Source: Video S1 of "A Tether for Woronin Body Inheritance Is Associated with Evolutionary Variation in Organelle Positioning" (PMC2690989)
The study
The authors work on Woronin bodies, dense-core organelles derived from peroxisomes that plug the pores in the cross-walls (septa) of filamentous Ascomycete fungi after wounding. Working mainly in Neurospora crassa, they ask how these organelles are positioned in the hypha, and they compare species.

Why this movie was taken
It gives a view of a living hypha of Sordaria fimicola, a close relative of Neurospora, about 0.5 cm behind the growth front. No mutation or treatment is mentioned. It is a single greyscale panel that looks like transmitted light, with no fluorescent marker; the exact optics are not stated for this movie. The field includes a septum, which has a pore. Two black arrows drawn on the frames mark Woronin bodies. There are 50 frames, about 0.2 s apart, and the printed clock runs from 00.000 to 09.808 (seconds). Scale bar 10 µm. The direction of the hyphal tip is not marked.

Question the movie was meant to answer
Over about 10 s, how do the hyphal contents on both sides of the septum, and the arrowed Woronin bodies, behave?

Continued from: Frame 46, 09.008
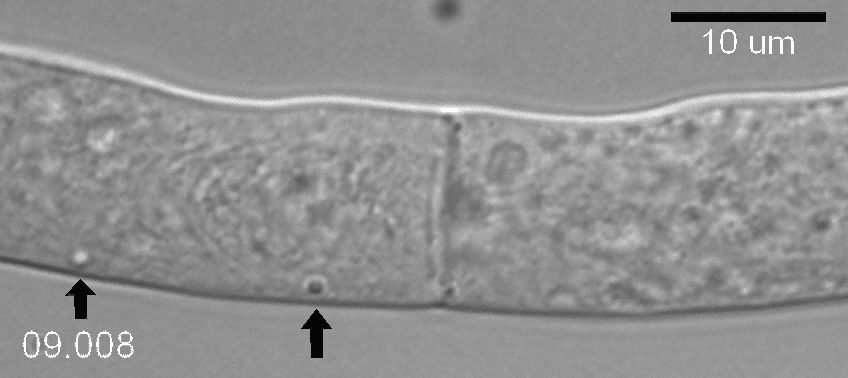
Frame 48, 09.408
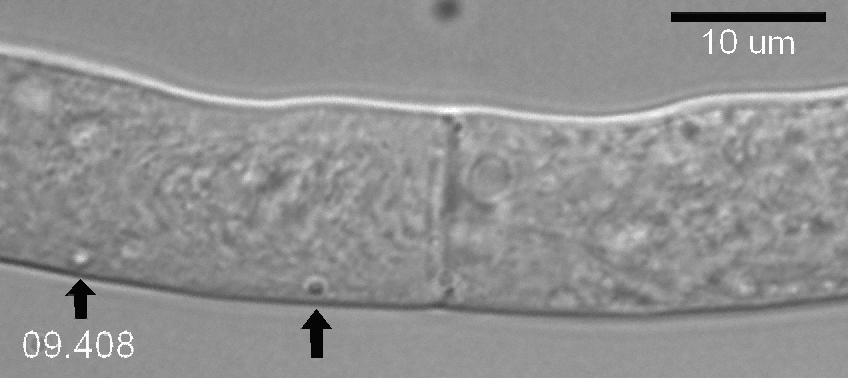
The ring-shaped organelle upstream now appears to be leaving its sheltered corner for the stream feeding the pore. It barely shifts in the first 0.2 s, then jumps about 1.3 µm toward the septum and inward from the side wall, at least as fast as the bulk stream past the septum. Inflow quickens as it narrows toward a pore, so a body crossing from a weak eddy into it should accelerate this way. The creased outline opens into a smooth, nearly round ring, so the earlier creasing was reversible, probably a tilt or elastic deformation. It has not yet reached the pore, and could still be turned back.

Past the septum, the dark patch near the midline moves steadily at about 4 µm/s, and the dark granule on the Woronin-body side at a similar or slightly higher rate, so the ring's jump is local rather than a general surge. Neither Woronin body drifts, consistent with cortical tethering.

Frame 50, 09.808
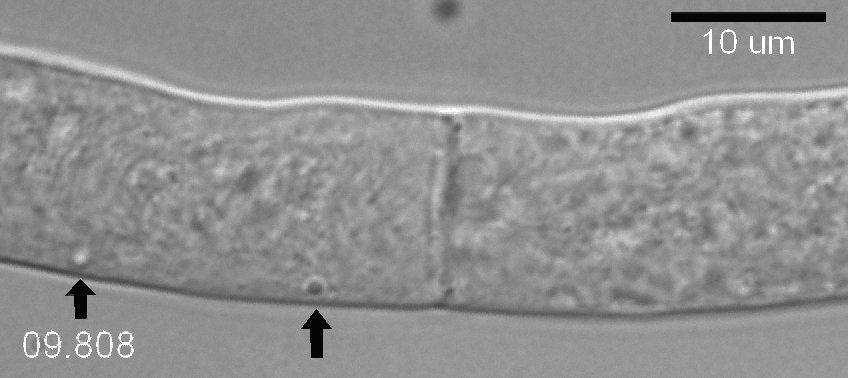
The stream ends at its fastest, nearly 5 µm/s on both sides of the septum, as the ring-shaped organelle upstream arrives back at the septum. The ring moves about 1.2 µm closer in the first 0.2 s, then barely advances as its outline fades to a partial arc against the septum. It now lies within about 1 µm of where it began, so it has nearly closed a loop in 10 s: recirculation in an eddy explains this better than a one-way trip to the pore. It may be deforming at the pore's edge, pressing on the septum beside it or leaving focus, and the movie stops before showing whether it crosses.

The ring's pause does not hold up the wider stream. In the arrowed compartment, the dark patch and the bright body farther downstream each move 0.7–0.8 µm per 0.2 s step, finer contents up to 1 µm, and streaks again point to the septum's middle upstream.

Neither Woronin body has drifted by even 0.1 µm in almost 10 s, although fine cytoplasm beside them, at the same distance from the wall, flows at 1–2 µm/s. Slow flow at the wall therefore cannot explain their stillness. Cortical tethering is the best explanation, probably keeping them available for wounding without obstructing flow; the tether itself and pore plugging are not seen here.

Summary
This *Sordaria* hypha is a pressurised tube whose compartments share cytoplasm through septal pores. Bulk flow, probably driven by a pressure difference, can supply growth but would drain neighbouring compartments after a cut; Woronin bodies plug the pore to prevent this. From 00.000 to 09.808, cytoplasm streams toward the septum on one side and away from it on the other, into the arrowed compartment, at about 3.6 µm/s on average and fastest, nearly 5 µm/s, at the end. Both sides change speed together, with brief dips (mild near 01.6, then 02.4–02.6, 04.2–04.4, 05.6–05.8, 07.0–07.4 and 07.6–07.8), the deepest to about 2 µm/s. Upstream, the central stream converges on the septum's middle and quickens from about 4 to 6 µm/s. Downstream, contents fan out toward both walls, and rounded bodies appear close to the septum (02.4, 03.2, 05.2), some slowing as they move away, as expected of a jet from a central pore. Cargo near the midline outpaces cargo near the wall. Upstream, beside the inflow, a ring-shaped organelle travels out to the side wall, away from the septum, inward and back, nearly closing a loop by 09.808. The arrowed Woronin bodies remain at the wall throughout.

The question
The movie answers the behavioural question clearly: apart from a weak return flow beside the septum, contents on both sides flow in one direction through the septal region, while both arrowed Woronin bodies shift by less than 0.1 µm. Comparing 00.000, 02.802, 05.204, 07.606 and 09.808 shows them at the same wall sites among changing contents. The strongest test is the fine cytoplasm right beside them: at the same distance from the wall it moves at 1–2 µm/s, so a loose body should have travelled some 10 µm or more. Slow flow at the wall is therefore not enough, and cortical tethering best explains the stationary bodies, though no tether is visible. The movie answers only partly how contents cross, because the pore is unresolved and no passage is captured. In Neurospora, the Leashin protein LAH-1 links Woronin bodies to the cortex instead of the pore, and the *leashin* gene is split in *Sordaria fimicola* as it is there (PMC2694278).

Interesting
First, the ring-shaped organelle's nearly closed loop, and finer contents creeping away from the septum along the same wall at under 1 µm/s, show a weak eddy beside the inflow. I am fairly confident of the eddy, less so of whether it releases organelles to the pore; the ring's identity is unknown. Labelled nuclei and inert tracer particles, filmed faster, would test both.

Second, cargo spread over more than 40 µm, on both sides of the septum, slows together, mostly for 0.2–0.4 s. The lost distance is not consistently made up in the next step, which argues against uneven frame timing alone. Large cargo crowding the pore, or pressure changes, could do this, and both should slow the two sides at once. The shared dips are convincing; their cause is not. High-speed imaging of labelled organelles at the pore, with flow tracked across neighbouring septa, could separate these.

Third, small dark bodies persist where the septum meets both side walls; one looks pale-rimmed. They could be additional Woronin bodies held at the septum's edge, or wall structure. I have low confidence in either. Fluorescently tagged HEX-1, and whether they move to the pore after wounding, would tell.

